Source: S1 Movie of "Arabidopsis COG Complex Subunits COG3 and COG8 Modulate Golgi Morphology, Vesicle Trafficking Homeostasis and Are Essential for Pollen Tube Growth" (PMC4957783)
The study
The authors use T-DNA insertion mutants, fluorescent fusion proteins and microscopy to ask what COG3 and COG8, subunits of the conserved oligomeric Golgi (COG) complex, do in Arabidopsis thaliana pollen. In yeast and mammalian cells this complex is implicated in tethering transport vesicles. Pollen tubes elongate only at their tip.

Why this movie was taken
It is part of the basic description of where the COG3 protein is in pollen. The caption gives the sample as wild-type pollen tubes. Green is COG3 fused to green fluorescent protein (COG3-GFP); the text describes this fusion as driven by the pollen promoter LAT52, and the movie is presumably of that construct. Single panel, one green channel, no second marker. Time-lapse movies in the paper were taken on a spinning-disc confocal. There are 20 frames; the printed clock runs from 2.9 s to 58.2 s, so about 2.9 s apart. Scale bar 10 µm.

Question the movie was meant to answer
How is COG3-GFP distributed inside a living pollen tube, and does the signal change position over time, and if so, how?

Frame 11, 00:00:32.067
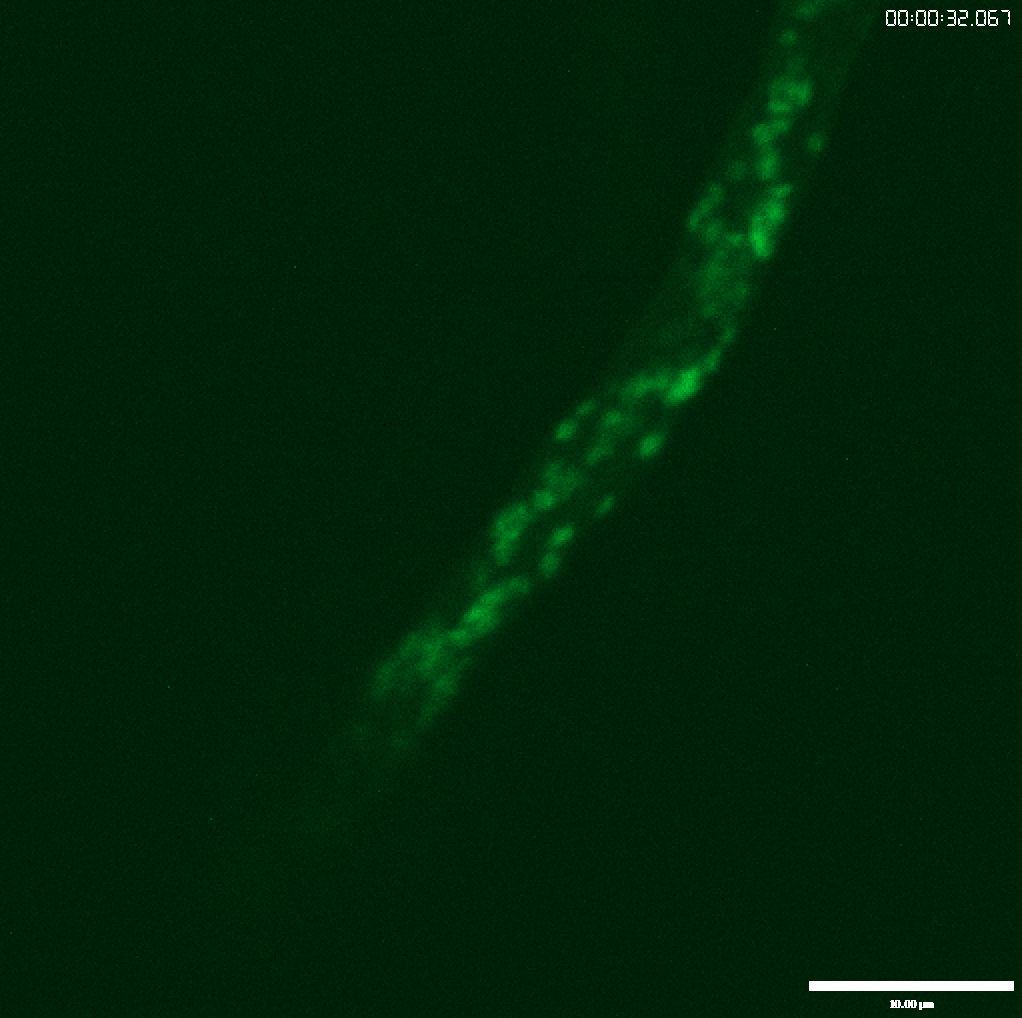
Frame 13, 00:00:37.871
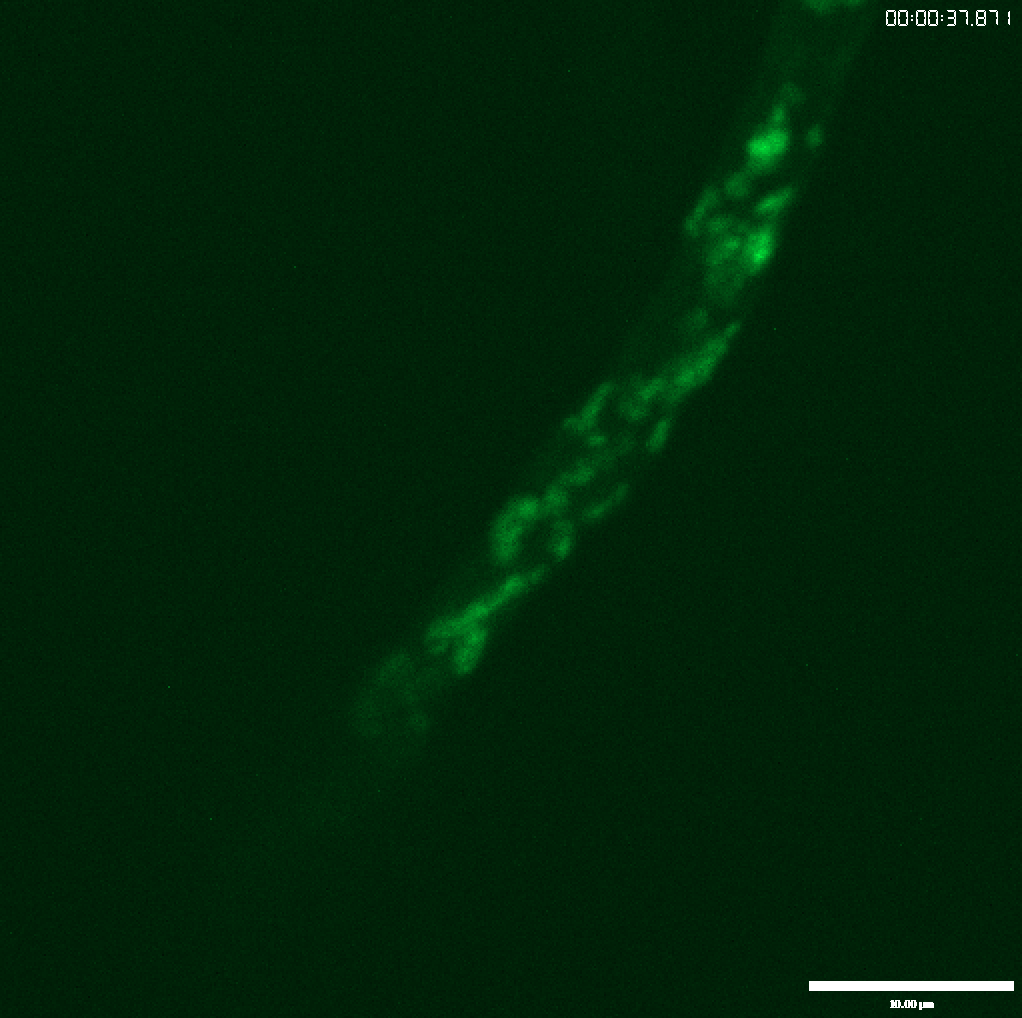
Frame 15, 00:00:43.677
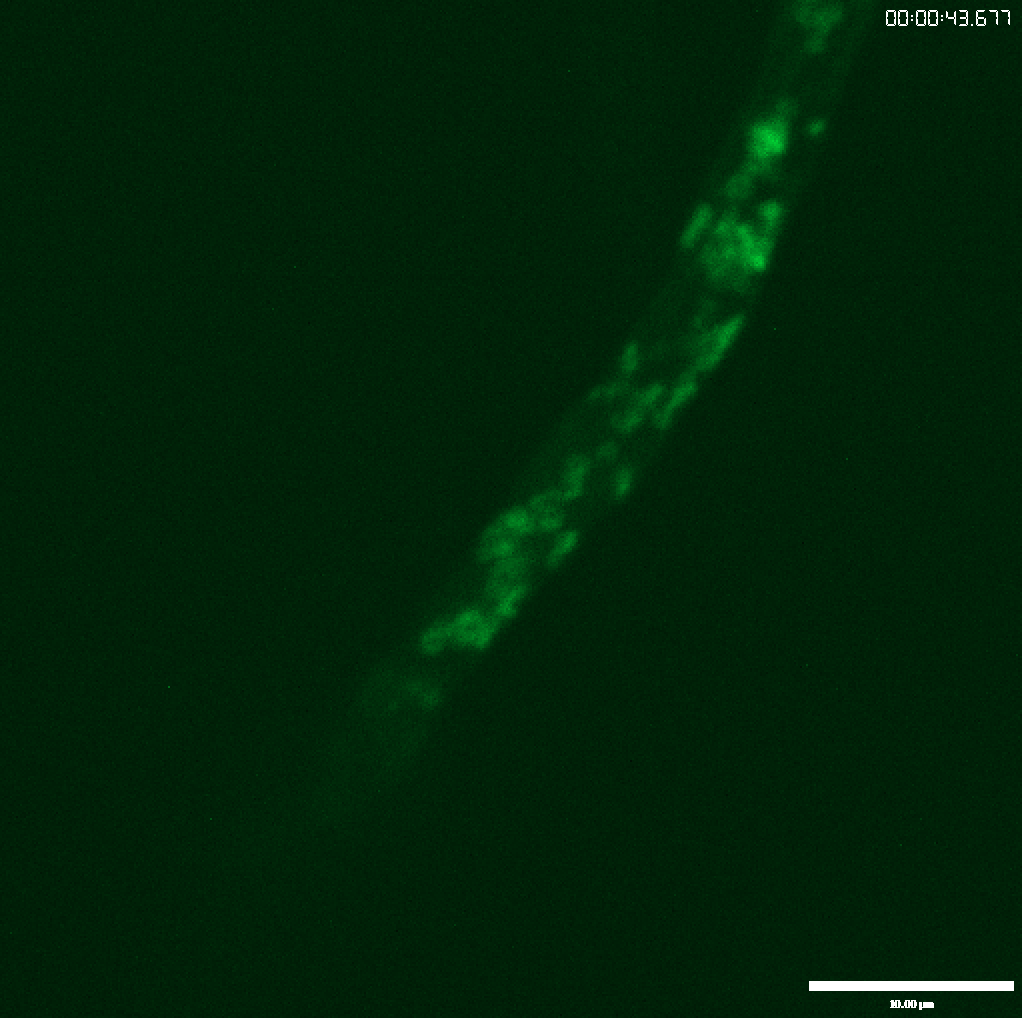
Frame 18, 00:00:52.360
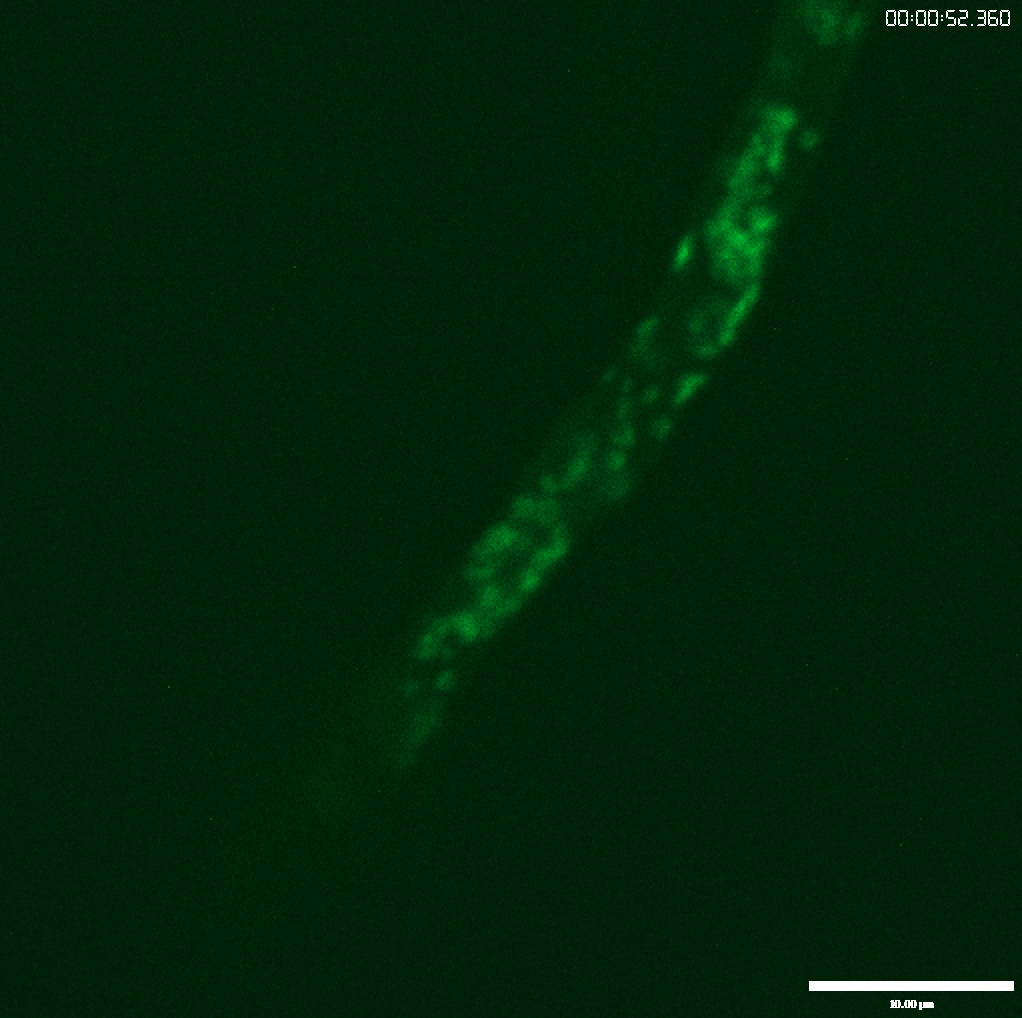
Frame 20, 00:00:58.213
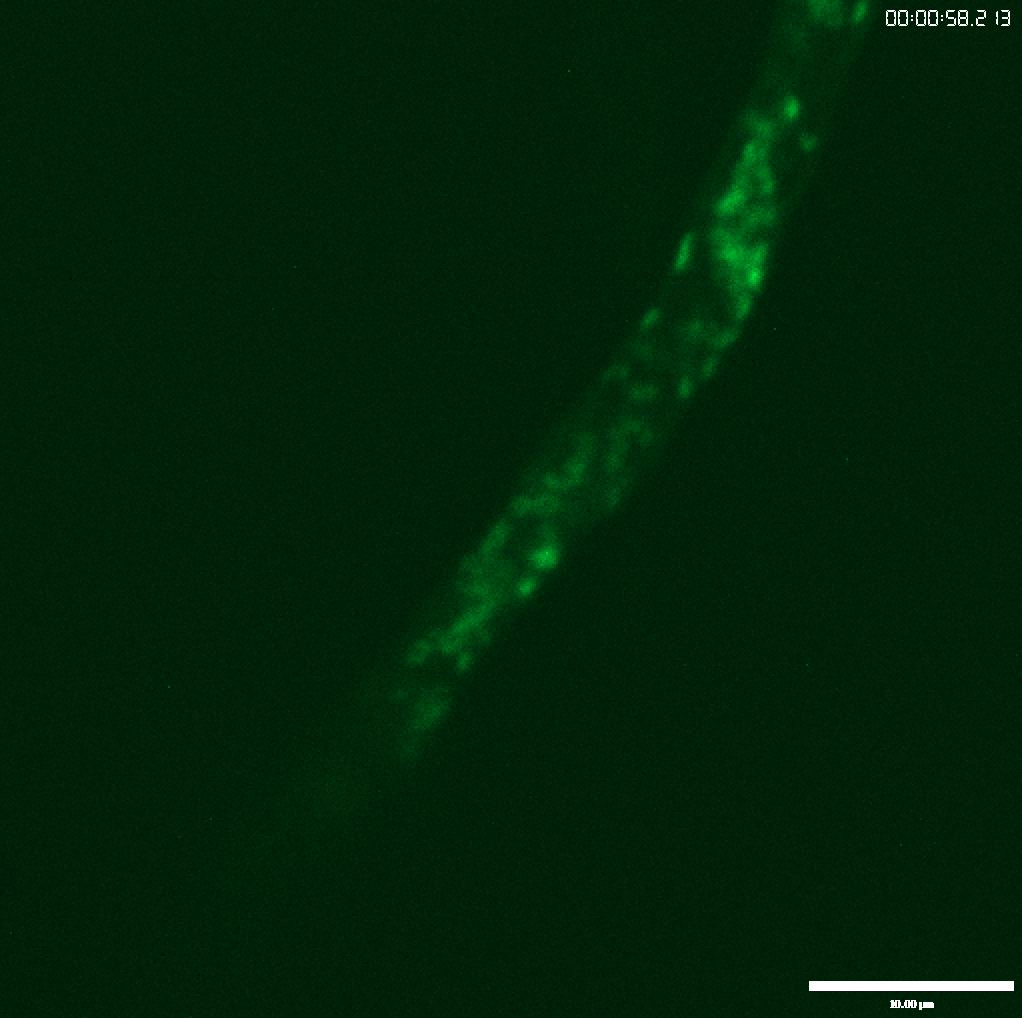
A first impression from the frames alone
Opposing organelle streams may converge at the bend and build the COG3 cluster there. Seen: between about 32 and 44 s, far-shank bodies mostly advance toward the tip while front-half bodies mostly return. From frame 14 a rounded, densely packed cluster of COG3 bodies sits at the bend. By frames 18-20 a chain of bodies on the outer flank joins it from the tipward side, and the far-shank cluster spreads into a chain reaching it from behind. The notes report signal rising by about a third in the bend cluster and falling by about a third in the front crowd. Inference: two facing flows would pile up stacks where they meet, with no obstacle or new COG3 recruitment needed. This differs from the simple reverse fountain usually described for pollen tubes. A focus change remains the main rival, because only one slice is imaged.

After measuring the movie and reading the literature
Golgi clump near a bend brightens; source unresolved
In one plant pollen tube, a clump of Golgi bodies near a slight bend brightens as bodies drift weakly into it from both sides and a blurred group seems to come into focus, but one optical slice cannot say which matters more, and another, nearly straight tube forms similar clumps.

What cannot be tested comes first: there is one slice, one bent tube and no actin or nuclear marker, so the cause of the cluster remains open.

Golgi stacks in pollen tubes travel in both directions, and the source paper says only that COG3-GFP bodies move with reverse-fountain streaming [14,33]. The first reader proposed that facing streams meet at the bend and build a cluster there.

The brightening is real. In the straightened tube, a 5.4 µm segment just behind the sharpest curvature gains 26% between frames 11 and 20 while the front crowd loses 25% and the tube as a whole loses 8% [6]. Drift across the tube, saturation and gain are excluded [1,9]. The bend is slight [4], and a dense patch was there from frame 1 [7].

Part of the proposed flow is also real. After frame 11, signal moves inward at both borders in 5 of 9 steps, against 2 of 10 before, and net inflow is positive from both sides for every border pair tried [34]. It accounts for 33-81% of the rise depending on the borders [34]. The flow method loses large jumps [8] and its closure error is about 53k [10], so the shortfall neither refutes nor proves convergence. I first argued that the tip side dominates; that does not survive. With one border moved by 20 px the two sides are equal, and the apparent exchange with the tipward neighbour is a match that about 10% of comparable windows show [34].

Timing is against convergence as the builder. The round ball is present by frame 14, but the outer chain reaches its border only in frames 16-18 [24]. Over the last three steps inflow is 2.9k against 35.5k observed [8]. The streams also reverse within the minute [8].

A hazy cloud ahead of the cluster in frames 8-12 retreats about 1.8 µm and becomes a bright mottled body [13,30]. Over frames 11-14 the ball gains 59k where in-plane flow predicts 3k [24]. I infer movement into focus. Against this, flow over frames 11-20 predicts 44 of 59k, and prediction and observation agree poorly step by step (r=0.11) [24].

In the nearly straight COG8-GFP tube, four build-ups reach 1.5- to 1.9-fold; two are fed from both sides and two from the shank only. The main movie has three: one two-sided, one shank, one tip [35]. Two-sided feeding is thus 3 of 7, in two tubes, and a bend is not required. S2's total signal also varies by about 16% [11], so focus may contribute there.

My reading is ordinary unsteady two-way streaming with transient crowding and a focus component. The nearest paper opened describes two-way movement and turnaround of mitochondria in root hairs [23]; pile-up in a pollen tube shank is what remains new, and it is not demonstrated here. Fast volume imaging of several bent and straight tubes would decide it.

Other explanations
1. Facing streams pile up at the bend and build the cluster (the first reader), about 0.25, raised from 0.2.
For: both borders inward in 5 of 9 steps against 2 of 10 before [34]; net flux inward on both sides for all nine border pairs tried [34].
Against: ball precedes the chain [24]; last three steps 2.9k against 35.5k [8]; flows reverse within the minute [8]; patch present from frame 1 [7]; one bend only, and the straight tube accumulates too [35].

2. Focus or z movement explains nearly all of the rise, about 0.12.
For: haze becoming a mottled ball; 58.6k against 2.9k over frames 11-14 [24].
Against: net inflow is present; over frames 11-20 flow predicts 44 of 59k in the ball box [24]; fine texture hardly changes [24]; s150-420 roughly constant [30].

3. New COG3-GFP recruitment, about 0.03. Against: local total roughly constant [30].

4. A hidden large organelle (vegetative nucleus, sperm cell, vacuole) shaping the cluster: untestable without a marker; could coexist with any of these. PMC11211427 shows such two-way movement [27].

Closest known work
Nearest opened: PMC3953408, mitochondria in Arabidopsis root hairs move both ways and turn around on circular actin bundles; its authors suggest the same for pollen tubes. Same: opposed organelle movement and reversal in a tip-growing cell. Differs: subapical turnaround, other organelle and cell, no shank pile-up. Left as new: only that one bent tube shows weak two-sided inflow with a mid-shank Golgi cluster.

PMC4957783 (source, opened by passages): same movie, called reverse fountain.

PMC6321563 (review, opened by passages): shank bundles of opposite polarity at cortex and centre; large organelles reverse near the subapical fringe.

PMC11211427 (opened by passages): vegetative nucleus moves back and forth with local streaming; nucleus, not Golgi.

PMC10346980 (opened, partly): lipid droplets in Arabidopsis pollen tubes average 0.22 µm/s, actin and myosin dependent; no net flux or clustering in the part read.

Seven searches [16,17,20,21,25,26,32] showed no title or abstract opening on Golgi pile-up between opposed streams in pollen tubes.

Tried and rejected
- Gain, bleaching, lateral drift or saturation as the cause: rejected [1,6,9].
- Mainly tip-side feeding (my first reading): withdrawn, border dependent and mass match not rare [34].
- Flux closure as a decisive test: residual SD 53k equals the shortfall [10]; fast shifts only partly recovered [8].
- Shank-chain prediction in a check: discarded, the crop began at s=100 and cut off inflow.
- Fine texture as a focus meter: changes too small [6,24].
- First S2 flow run returned nothing; repeated at reduced size [19,35].

